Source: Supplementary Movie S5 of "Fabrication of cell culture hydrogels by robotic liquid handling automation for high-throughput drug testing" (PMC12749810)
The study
The authors use a liquid-handling robot to cast thin, flat fish-gelatin hydrogel films in standard multiwell plates, and test whether cells on these films can be used in imaging-based drug assays.

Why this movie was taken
It is part of a drug test on human HaCaT epithelial cells, seeded sparsely on 10% w/v gelatin gels in a plastic 96-well plate 24 h before treatment. Imaging is label-free digital holography (HoloMonitor M4, 20x objective, 635 nm laser) inside an incubator; contrast comes from the phase (refractive index) shift, not from fluorescence. Eight panels, one field of view per condition. Top row, left to right: 0.1% DMSO (vehicle control), nocodazole 12.5, 25 and 50 ng/mL. Bottom row: Geneticin 1500 µg/mL (positive control), paclitaxel 0.5, 2.5 and 12.5 ng/mL. Nocodazole and paclitaxel both act on microtubules. One image per hour for 48 h from drug addition; elapsed time is printed in each panel. Scale bar 50 µm. The movie opens with a title card.

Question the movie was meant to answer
Can cells on the hydrogel be followed by holography, and how do cell shape and the area they cover change over time in each condition?

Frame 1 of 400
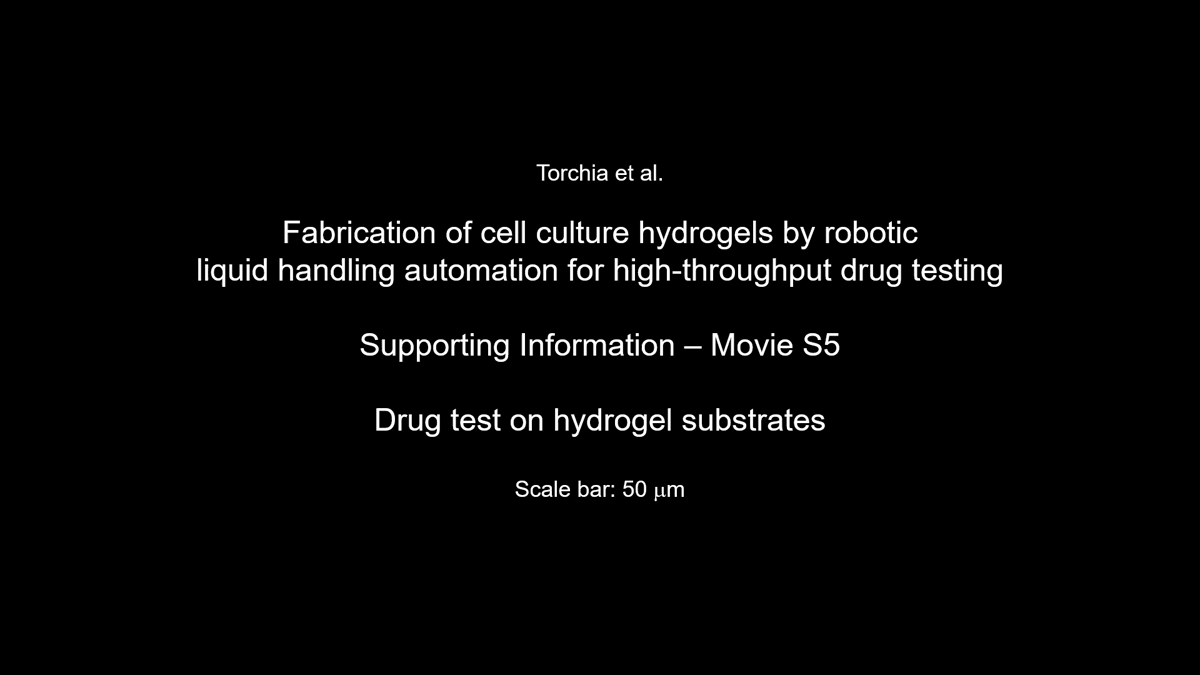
HaCaT cells are immortalised human keratinocytes, grown here as sparse cultures on a soft gelatin film. In other work, such cells grip gelatin and adsorbed serum proteins through integrins, spread by pushing out actin-driven lamellipodia, and join neighbours through cadherin junctions and desmosomes to form cohesive islands. Microtubules organise transport and polarity in interphase and build the spindle at division, when a cell rounds up, segregates its chromosomes and respreads as two daughters. Covered area therefore reflects spreading, proliferation and cell loss together.

The drugs attack different parts of this cycle. Nocodazole binds tubulin and opposes polymerisation, while paclitaxel stabilises microtubules. At these nanomolar doses, both would be expected to disturb spindle dynamics first. In other cells, full arrest ends in death or in exit without anaphase, but low nanomolar paclitaxel lets cells divide on multipolar spindles without arresting (PMC10602348). Geneticin blocks ribosomal translation, so its toxicity should build as proteins fail to be replaced, largely independently of division. Holography reads optical thickness: a flat, spread cell delays light little, whereas a rounded one delays it strongly, though phase alone cannot separate mitotic from dying cells.

The cells' present state is unknown, because this frame is only the title card. Attachment, starting density and any drug response must wait for the first images.

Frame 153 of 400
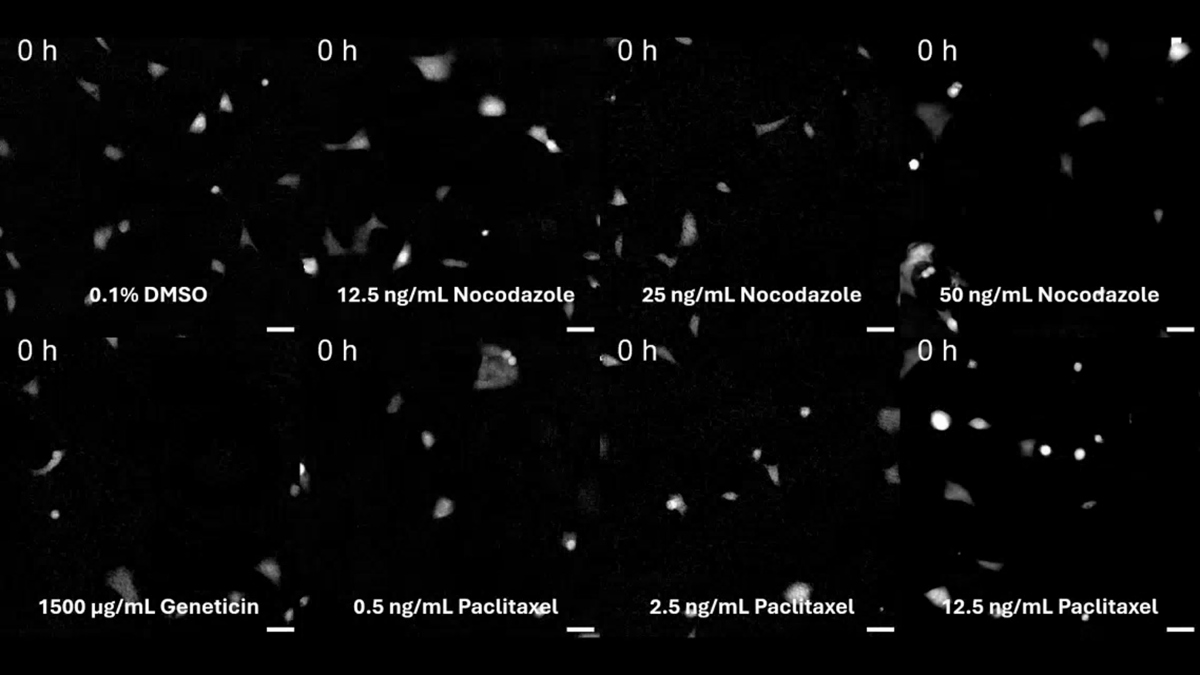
The keratinocytes have attached to the gelatin and begun to spread during their 24 h of culture, giving a baseline at 0 h in every condition. Most are small bodies of about 300–1,300 µm² with triangular, spindle or tapered outlines, which suggests that adhesions hold their edges against actomyosin tension. Outline alone does not give cell number: in the authors' recording of fluorescent HaCaT cells on hydrogel, one angular patch about 40 by 55 µm holds four nuclei. The smaller bodies are probably single cells, and the larger ones may be pairs or small groups.

The broad, thin patch in the 0.5 ng/mL paclitaxel field covers about 5,600 µm², so it is probably a young island of several cells. Two small round bodies at its margin could be new daughters or loosely attached cells. Other compact, optically thick cells are poorly attached, mitotic or dying.

The starts are unequal. Cells cover about 3–6% of each field, most at 12.5 and 50 ng/mL nocodazole, and rounded cells are already numerous at 12.5 ng/mL paclitaxel. With drug only just added, mitotic arrest has had no time to accumulate, so this reflects seeding and sampling. Each field must be judged against its own start.

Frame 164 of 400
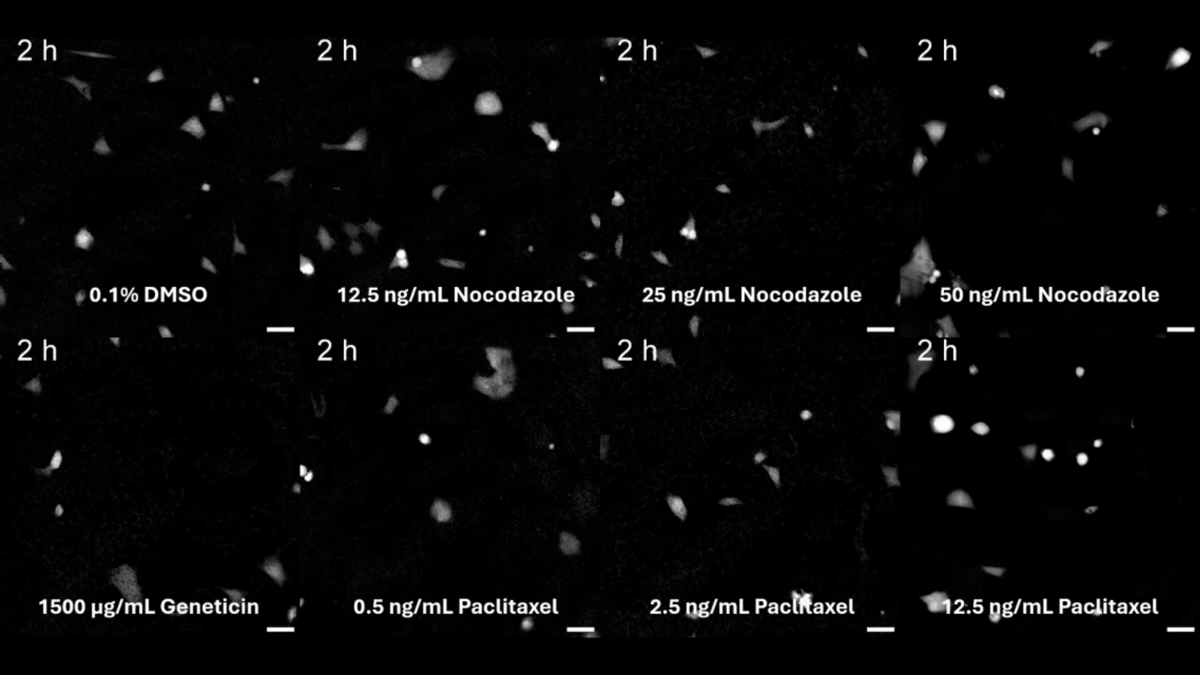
The keratinocytes are remodelling their adhesions and edges within hours in every condition, but no dose-ordered drug effect has emerged. The DMSO controls do this too: a spread cell and its small round neighbour appear as one elongated body by 1 h, then as a compact, optically thick form by 2 h. Contact followed by actomyosin contraction would explain this.

At 50 ng/mL nocodazole, a bright, rounded cell flattens and elongates, so it was alive and can still spread. It may have been attaching late or leaving mitosis, though no pair of daughters is seen. Its broad neighbour meanwhile contracts. At 12.5 ng/mL nocodazole, a thin patch draws apart into smaller bodies, consistent with weakly joined cells separating, and a tapered cell begins to gather into round bodies.

At 0.5 ng/mL paclitaxel, the broad patch extends, then becomes a crescent. Its marginal round bodies are gone, favouring loose attachment over new daughters. At 2.5 ng/mL, a smooth, thick patch shrinks to a lumpy cluster by 2 h, an early loss of spreading with unclear cause. At 12.5 ng/mL, the rounded cells stay round, but they began that way, so arrest cannot be inferred.

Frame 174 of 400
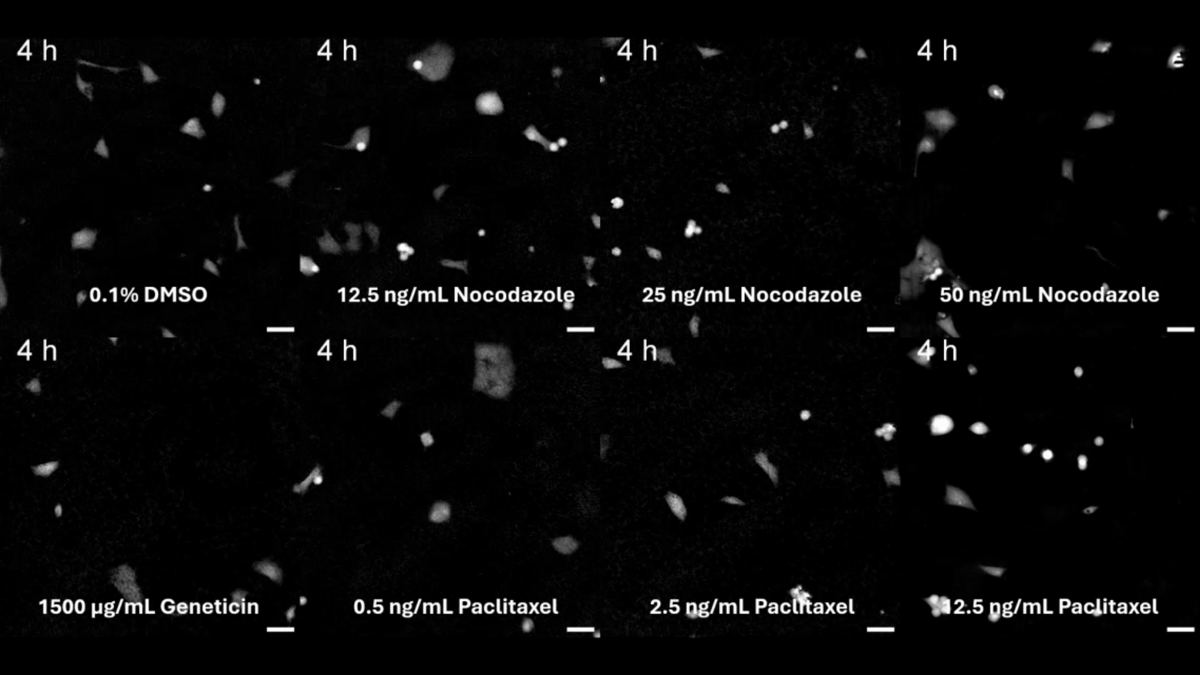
Some drugged keratinocytes are now giving up their spread shape within an hour or two, while many neighbours keep remodelling. At 25 ng/mL nocodazole, a long, thin cell gathers into a compact form by 3 h and appears as two optically thick round bodies, each about 15 µm wide, by 4 h. The pair could be new daughters, since mitosis fits this timing. A nearby triangular patch becomes three round bodies, a tapered patch at 12.5 ng/mL nocodazole does the same, and a patch at the 2.5 ng/mL paclitaxel field edge ends as several. In both nocodazole patches total phase signal stays nearly constant. The lobes are therefore more likely whole cells of a small group rounding together, by contraction or in mitosis, than fragments of one dying cell. Respreading would support this.

Rounding is reversible elsewhere: the compact DMSO cell flattens again, and at 0.5 ng/mL paclitaxel the crescent refills into a broad sheet. The fragmented patch at 12.5 ng/mL nocodazole partly rejoins, and at 50 ng/mL the respread cell reaches its contracted neighbour by 4 h. Geneticin cells still reshape without obvious collapse. Dose ordering remains unproven.

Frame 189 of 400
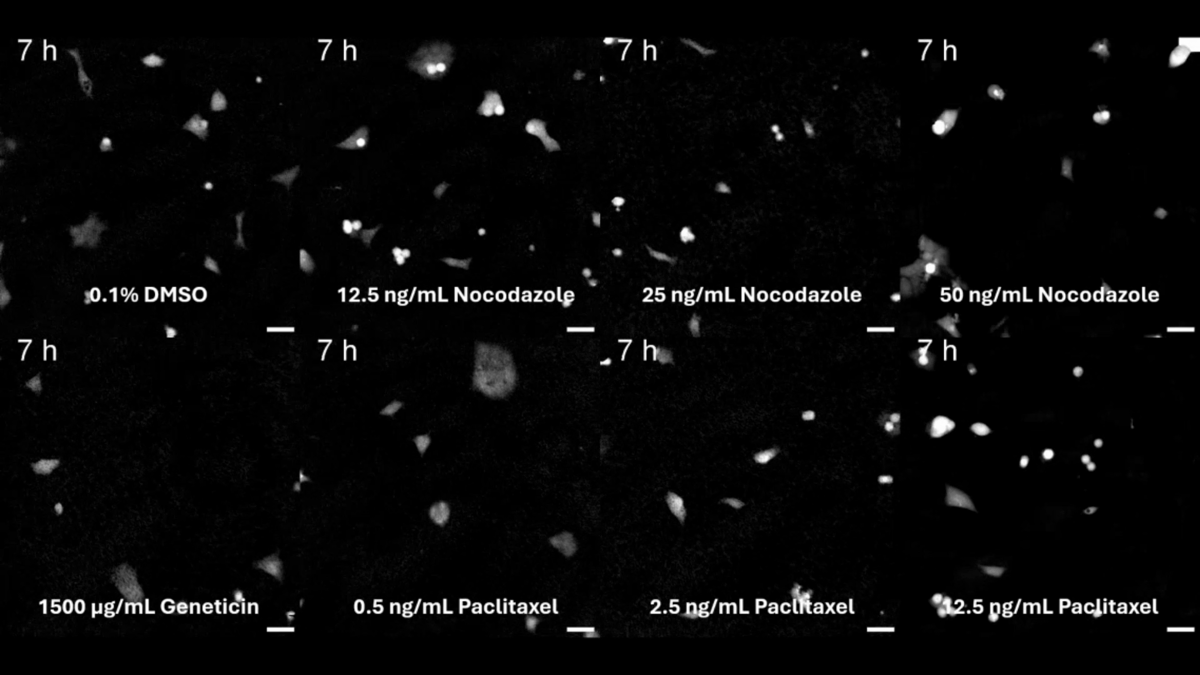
Undrugged keratinocytes can round and recover within an hour, as expected of normal mitosis. One flat DMSO cell appears as two touching round bodies, each about 19 µm wide, at 6 h and as a single spread patch at 7 h. Division with daughters respreading in contact is plausible, though two contracting neighbours would look alike. Another compact DMSO cell spreads into a star.

At 0.5 ng/mL paclitaxel, a flat cell is round at 6 h and flat again by 7 h. No second daughter is resolved, so quick mitosis and transient contraction both fit, whereas prolonged arrest does not.

At 12.5 ng/mL nocodazole, the thin patch loses most of its area by 5 h, leaving thick round bodies beside one narrow cell, and a thick patch becomes lobed at 6 h. The round bodies at 25 ng/mL are still unspread, which weakens the daughter reading.

At 50 ng/mL nocodazole, two neighbours join by 5 h, lose their seam by 6 h, then contract around a thick ball by 7 h, so contact does not prevent rounding. A 2.5 ng/mL paclitaxel cell also broadens, then compacts. The Geneticin cells barely change, consistent with slow protein depletion. No dose order is established.

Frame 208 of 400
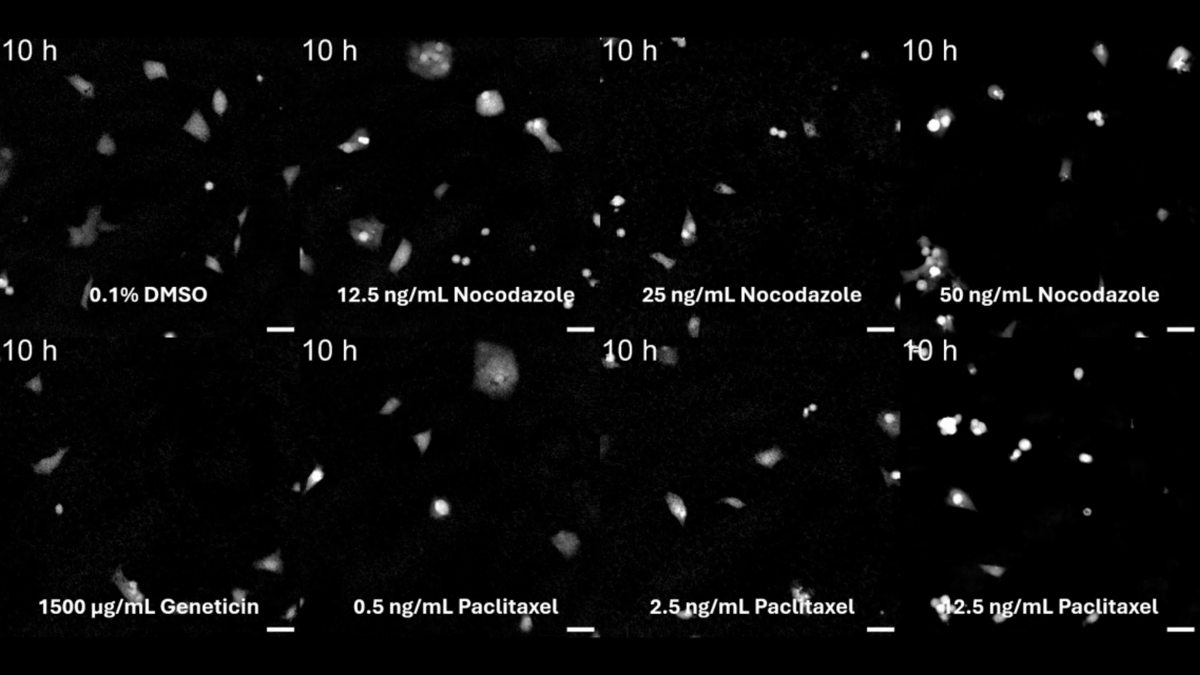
Rounded or lobed keratinocytes can still recover, so shape at a single hour does not reveal fate. At 12.5 ng/mL nocodazole, the three round bodies give way to one elongated patch by 8 h, and a second thick group is a broad adherent patch with a few round bodies by 9 h, although its flat neighbour may have spread beneath it. At 25 ng/mL, the three-lobed cluster becomes a spindle. This supports whole cells rounding and respreading over apoptosis, whether through contraction or mitotic exit.

Elsewhere adhesion is being lost. The group at the edge of the 50 ng/mL nocodazole field retracts into several round bodies, and the broad Geneticin patch shrinks into a thick cluster at 9 h, perhaps an early toxic effect, but partly loosens at 10 h. At 12.5 ng/mL paclitaxel, two thick patches become lobed, while another partly spreads at 8–9 h and rounds again by 10 h, arguing against continuous arrest in that cell.

Several DMSO cells flatten and broaden, consistent with intact spreading. Round pairs at 25 ng/mL nocodazole and 2.5 ng/mL paclitaxel remain unspread, leaving division unconfirmed.

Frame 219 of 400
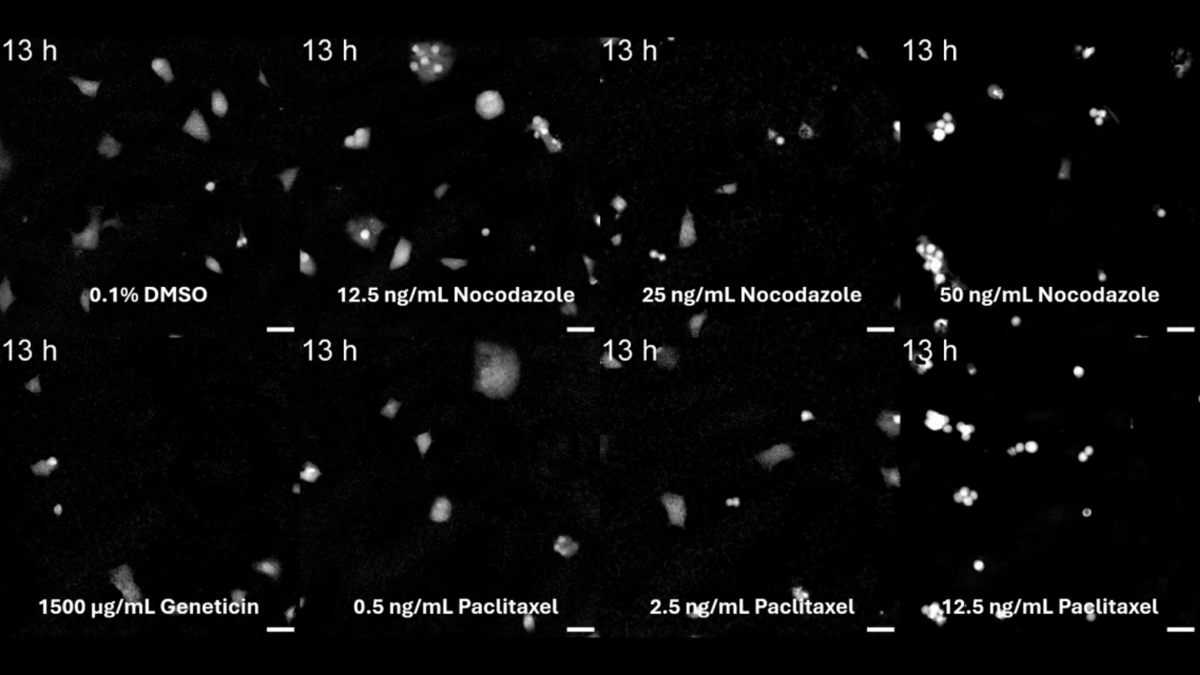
Keratinocytes at the two highest doses are losing attached area, while those elsewhere still move in both directions. At 12.5 ng/mL paclitaxel, a thick-centred patch withdraws its thin margin by 12 h and is a cluster of at least four round bodies by 13 h. A flat cell near it gathers up over the same hours. Adhesion release with actomyosin contraction probably drives both; mitotic rounding of several cells or failed exit remains possible.

At 50 ng/mL nocodazole, the edge group sheds its remaining thin margins, yet one small cell nearby stays flat. A very thick cluster at the field corner turns dim and grainy between 12 and 13 h. Stripes crossed it at 3–4 h too, so failed phase reconstruction is likelier than membrane rupture.

At 12.5 ng/mL nocodazole, round bodies accumulate without loss of the island: the large patch at the field margin carries about five by 12–13 h and stays spread. Slowed mitosis in some of its cells would explain this. A round pair there gives way to one elongated cell. In DMSO, a thin spindle rounds into a pair by 12 h. The thick Geneticin cluster flattens again, so early toxicity is unsupported, although another Geneticin cell gains a round body.

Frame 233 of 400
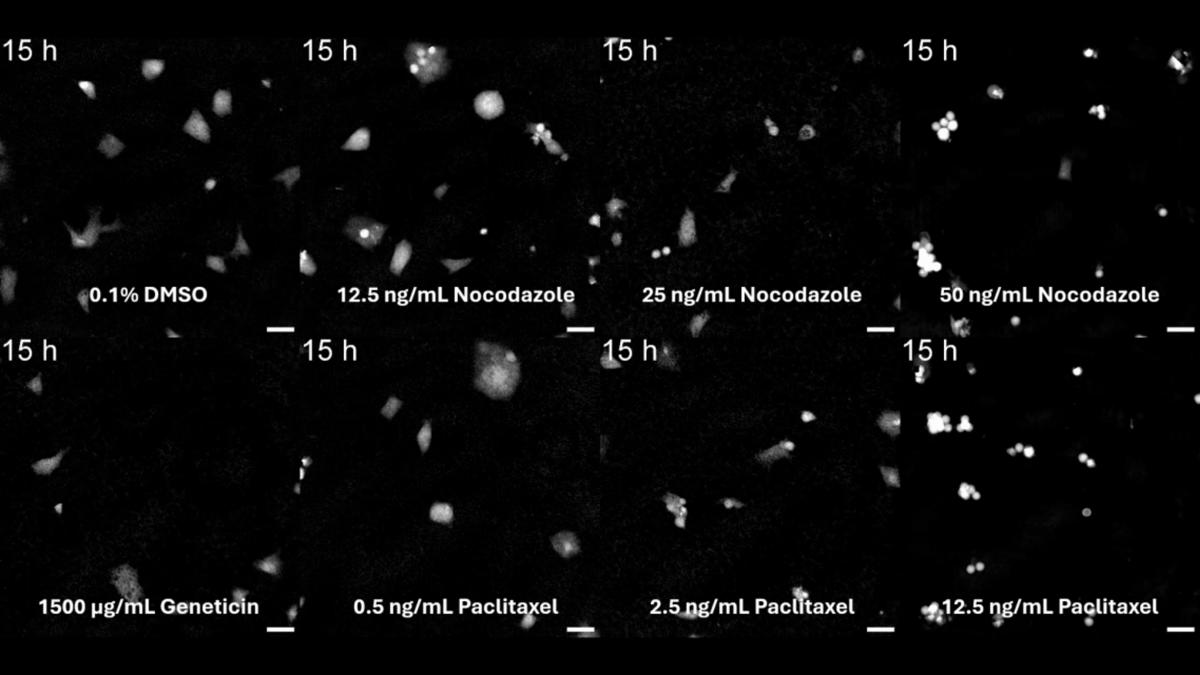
Keratinocytes at the lower doses still re-form adhesions after rounding, whereas at 12.5 ng/mL paclitaxel the clusters stay thick and lobed. There, a body that was paired at 12 h and single at 13 h is two round bodies again by 14 h, and neither has flattened by 15 h. Cleavage is possible, but so are failed cleavage and fragmentation, since no chromosomes are visible.

At 0.5 ng/mL paclitaxel, a lobed patch flattens by 14 h. At 2.5 ng/mL, a body that was paired from 8 h is single at 13–14 h and tapering at 15 h, favouring one lobed cell or failed division over two daughters. Its spread neighbour abruptly gathers into thick lobes between 14 and 15 h. A compact DMSO cell and a Geneticin cell both respread, so Geneticin has not yet abolished adhesion.

At 50 ng/mL nocodazole, the edge group tightens further, and a patch formed from two joined cells remains a cluster of round bodies. The corner cluster shows thick material again by 15 h, which a ruptured cell should not regain, so its graininess was probably a phase-reconstruction failure.

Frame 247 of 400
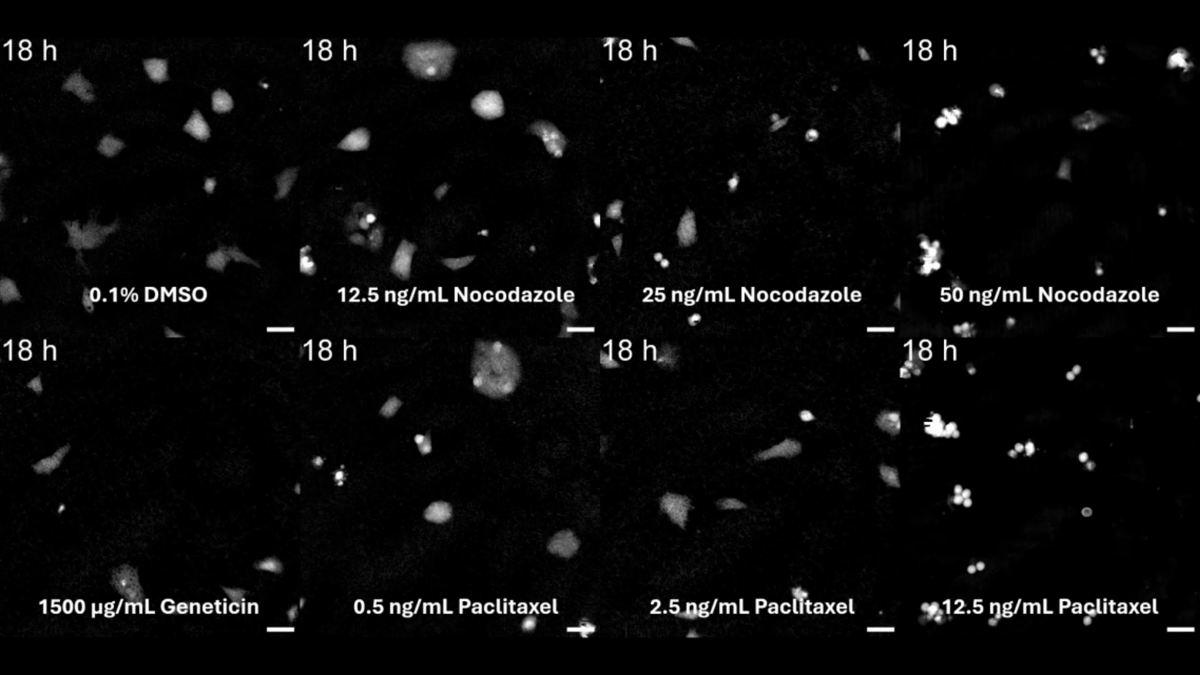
Even at 50 ng/mL nocodazole, some keratinocytes can still rebuild adhesions. There, a cluster that had stayed round and lobed from about 7 to 15 h loosens at 16 h, flattens at 17 h and is a broad, tapered patch by 18 h, having doubled its area with no rise in phase signal. Some nine hours of rounding followed by spreading fits mitotic arrest and slippage without cleavage, since no separate daughters are evident, but recovery from interphase contraction would look the same. Nearby rounded groups do not recover.

At 2.5 ng/mL paclitaxel, the patch that gathered into lobes at 15 h respreads. At 12.5 ng/mL the clusters persist, and another round body becomes a touching pair by 16 h that does not spread.

Lower doses also show losses. At 0.5 ng/mL paclitaxel, two compact bodies with tiny satellites appear near the field edge at 16 h, probably apoptotic remnants, and a tapered cell rounds up. At 12.5 ng/mL nocodazole a flat patch becomes patchy, and several cells at 25 ng/mL compact. Two DMSO cells touch by 16 h and stay together, perhaps starting a cadherin contact, while Geneticin cells change little.

